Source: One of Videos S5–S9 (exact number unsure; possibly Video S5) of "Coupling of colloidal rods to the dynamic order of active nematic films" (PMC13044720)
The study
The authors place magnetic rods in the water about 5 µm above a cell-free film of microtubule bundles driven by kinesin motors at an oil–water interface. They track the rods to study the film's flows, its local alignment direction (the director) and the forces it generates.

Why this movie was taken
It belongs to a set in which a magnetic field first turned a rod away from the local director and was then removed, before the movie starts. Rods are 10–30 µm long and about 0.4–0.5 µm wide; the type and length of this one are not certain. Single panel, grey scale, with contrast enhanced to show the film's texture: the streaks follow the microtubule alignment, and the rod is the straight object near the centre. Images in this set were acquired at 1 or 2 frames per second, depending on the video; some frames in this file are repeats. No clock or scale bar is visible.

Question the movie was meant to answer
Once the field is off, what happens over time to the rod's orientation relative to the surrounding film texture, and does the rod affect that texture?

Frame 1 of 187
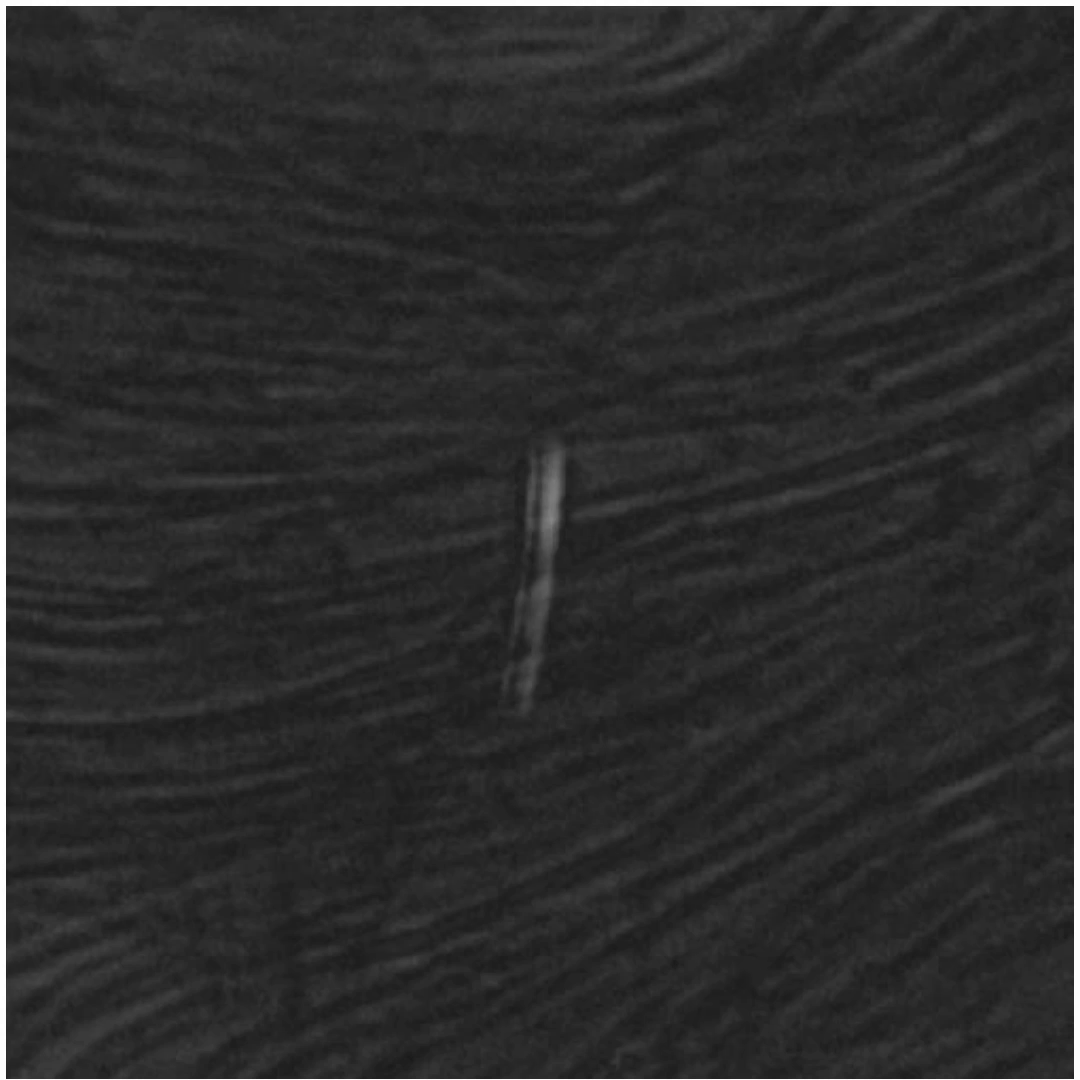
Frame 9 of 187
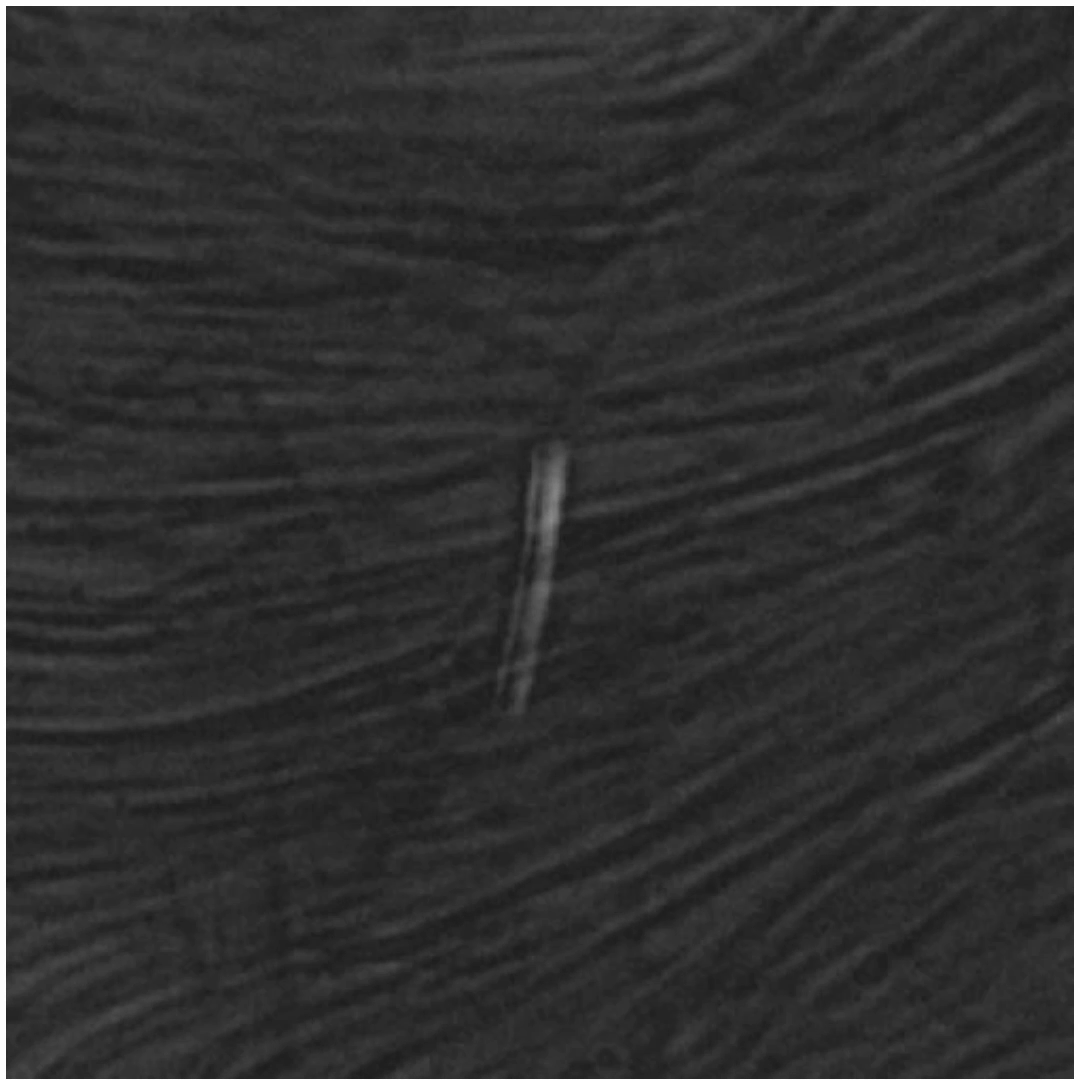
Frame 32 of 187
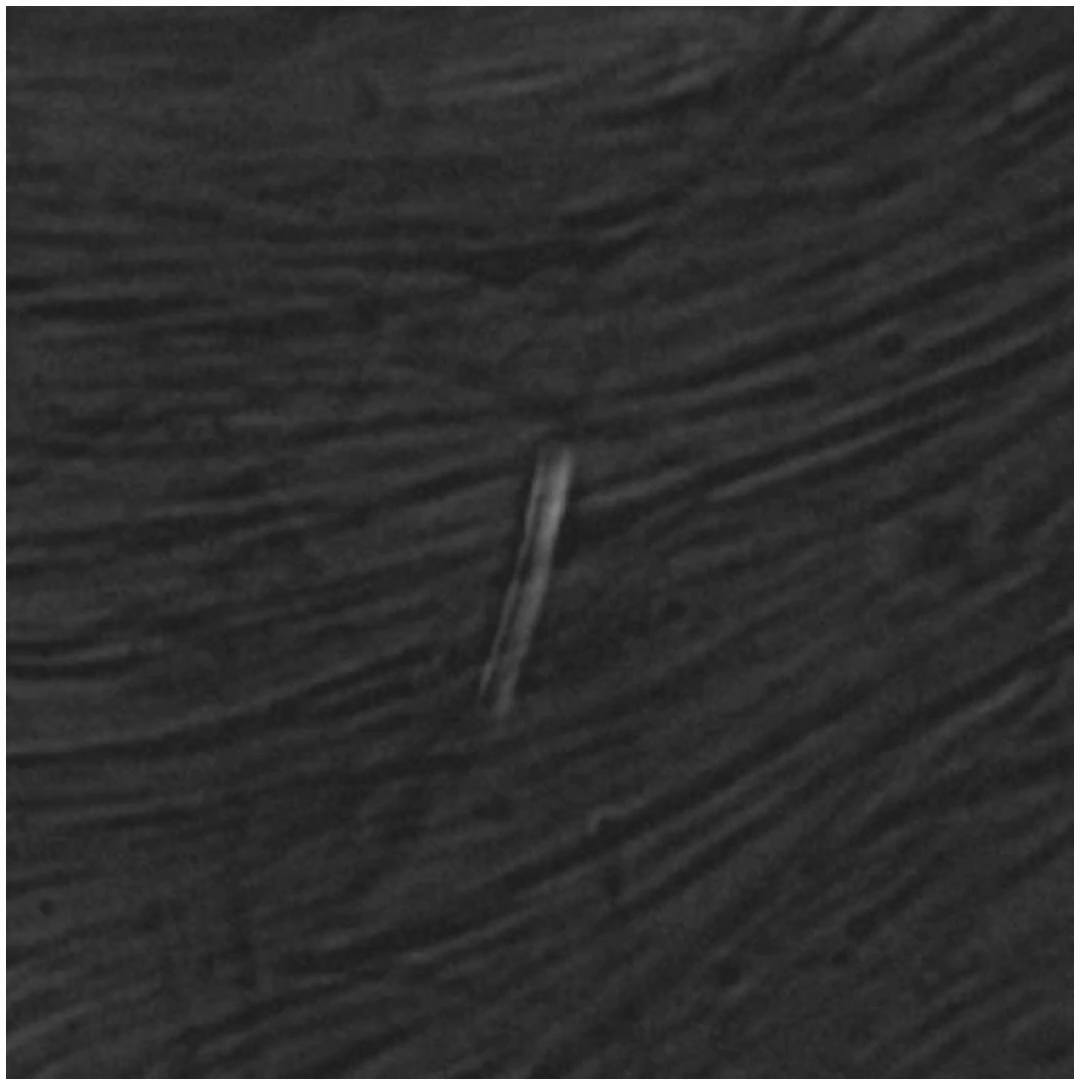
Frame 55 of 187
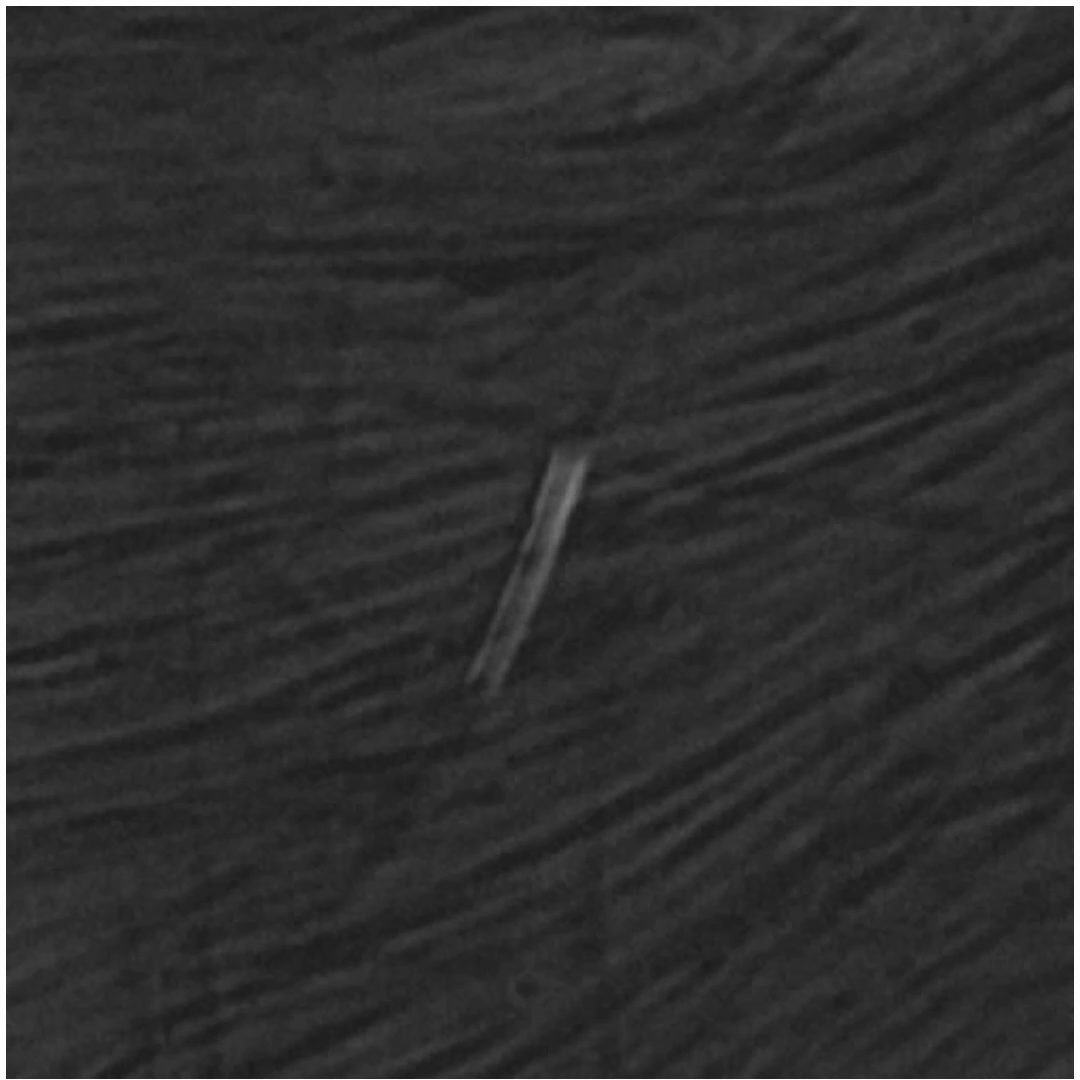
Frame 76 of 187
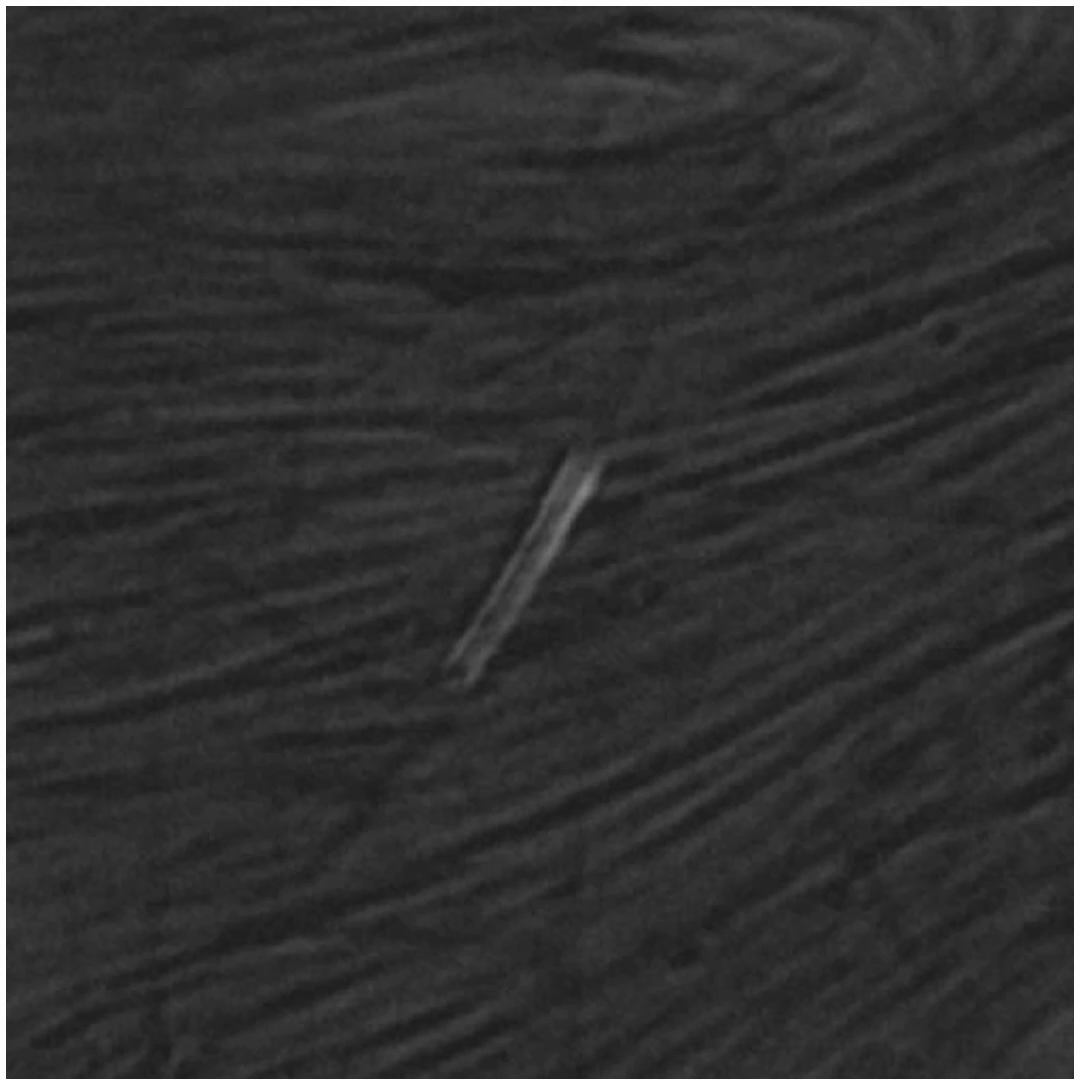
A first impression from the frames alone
Features drifting along the bundles suggest faster stretching than bundle narrowing shows, so viscous drag may explain more of the rod's turn than the notes allow. Seen: the small particle on the upward-curving side drifts outward along the bundles until roughly frame 80-90. The dark lens and transverse lines on the flatter side drift outward the other way. By eye from the contact sheets, these opposite drifts give about 0.5-0.7% extension per new image, above the 0.2-0.5% narrowing in the notes. Established: a thin rod in planar stretching turns fastest at 45 degrees. Inference: averaging both estimates gives roughly 0.3 degrees per image from stretching, plus film rotation in mid-movie. That is close to the relative closing rate after frame 76, though still low for the fastest stretches. It weakens the case for an elastic torque. Caveats: the markers lie far from the rod and the particle's height is unknown.

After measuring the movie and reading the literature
Film flow explains only part of rod's turn
Markers in the film really do drift apart at about 0.6-0.7% per image, but the flow measured in the film predicts only part of the rod's swing back: about a third to a little over half in this movie, and less than the observed turn in 5 of the 5 movies measured.

What is missing comes first: water flow at rod height and torque were not measured, so the cause of what follows is untested.

The observation is real. Counting only the 120 distinct images, all three markers drift as described: the ring-like particle slides outward until about frame 86 and stalls, while the dark lens and transverse lines go the other way. Horizontal separations grow 0.57-0.75% per image. The markers lie far from the rod, so this mixes stretch with shear. Near the rod, registration gives 0.23-0.41% narrowing in the director frame and no larger stretch, though stretch along streaks is harder to recover.

The interpretation holds in part. Put into the thin-rod equation with no free parameter, the fitted flow turns the rod the right way, about 0.1 deg per image early and 0.2-0.3 in mid-movie, as the reader guessed. The rod turns 0.3-0.4 early and 0.55-0.7 later. The film-wide fit supplies about 20 of 51 degrees; the reader's own markers supply 4.4 of 16.7. Shear along the bundles, which the reader did not separate, works against the turn. Film beside the rod ends moves faster than the fit and would give about 58%: nearly all of the turn in frames 70-117, a quarter or less in the first 47 frames. The rod's own image does not leak into that measure.

In the four other field-off movies, until the rod is within 35 degrees of the director, the fit predicts 29 of 79, 28 of 43, 5 of 56 and 45 of 74 degrees, so the summed shortfall is 5 of 5. It survives 16 of 16 changes of radius and image spacing, with every bootstrap range below the observed turn. Near-end flow also falls short in all four. Against this: the 5-of-56 movie matches poorly between images; several intervals are over-predicted; and in the clearest movie prediction equals or exceeds the turn once the rod is nearly aligned. So the shortfall is a statement about the summed early turn in five movies, no more.

The paper (Figs 5-8 and the supplement) already attributes the turn to drag and rejects elasticity. The finding's inference is thus its published conclusion. Figs 7 and 8 show the mismatch without naming it; the text, with a caution about noise, calls slope 1 seemingly confirmed. Steeper flow near the rod, or another torque such as contact with loose microtubules, could fill the gap; these movies cannot decide.

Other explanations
1. Drag is sufficient and the linear fit underestimates the flow near the rod. For: near-end film velocity explains 58% here and 80-95% in f70-117; 72-77% in other9; in the harsh test stretch is under-recovered. Against: near-end flow is still below the observed turn in 5 of 5, early bins here give 20-30%, and markers give 27%. About 45%.

2. Extra torque from contact with the thin dilute layer of unadsorbed microtubules that the paper says appears to set the rod height. For: the summed residual is toward alignment in 5 of 5. Against: the layer is not imaged; some intervals have the opposite residual. About 20%.

3. Elastic torque from the film director. For: right sign. Against: the paper states no measurable director distortion and about 5 um separation. I did not test distortion. About 7%.

4. Residual magnetic torque from soft magnetic cores. Against: it would have to favour each film's own direction. Untested. About 7%.

5. Film near the rod is dragged by the rod, so near-end motion is partly effect. Would widen the shortfall. Untested. About 10%.

6. Registration failure in fast movies. Real for other6: match only 0.51-0.66 and film moves a lot between images, so its very large shortfall (about 10-fold) is the least secure. About 10% as the main cause overall.

7. Repeated or dropped frames: rod and film are compared over the same image pairs, so not the cause. Rod halo: rejected for the near-end measure in this movie.

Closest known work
Only one paper was opened: PMC13044720 (source). Same: mechanism and parameter-free test, averaging flow over about twice the rod length. Differs: it reads the result as agreement with slope 1; summed over the large-angle phase, I find the film-wide prediction to be 8-65% of the turn in the four other movies and 29-38% in this one. What is left as new is only this per-movie tally of a shortfall already visible in its Figs 7-8.

Not opened, abstract openings only: PMC10321743 (data-driven model of kinesin-microtubule films; no rods mentioned), PMC11424714 (theory of a disk rotating inside a weakly nematic film), PMC6331558 and PMC6420569 (colloids in passive nematics, elastic alignment).

Four searches returned no other measurement of a rod above an active nematic film; these match titles and abstracts in an open subset only.

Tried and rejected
- First affine script gave no output and a check stopped on an index error; both rerun.
- Blob-moment rod angles wobbled by several degrees; replaced by a line search.
- Jumpy rod tracking in other movies replaced and overlay-checked.
- Harsh decorrelation test (match 0.35-0.43) exaggerated the along-bundle bias relative to the data (0.73-0.88); repeated with milder noise.
- Rod halo as source of the near-end signal: rejected in this movie.

Measurements against a general shortfall:
- other7 f64-127: predicted 34-36 of 39 deg; after f127 prediction equals or exceeds the turn (20 vs 16, 16 vs 15, 15 vs 9, 10 vs 7, 10 vs 7).
- other9 f47-61: 8-9 predicted against 1.5; over f47-89 about 24-25 against 20.
- other8 f72-102: 8-9 predicted against 2; but f117-139: 0 against 19.
- other6 after alignment is erratic, sometimes with opposite sign.
- other8 sensitivity: 21-42 of 79 deg depending on radius and lag; one bootstrap limit reached 67.
- Near-end film flow raises this movie to 58% and other9 to 72-77%.

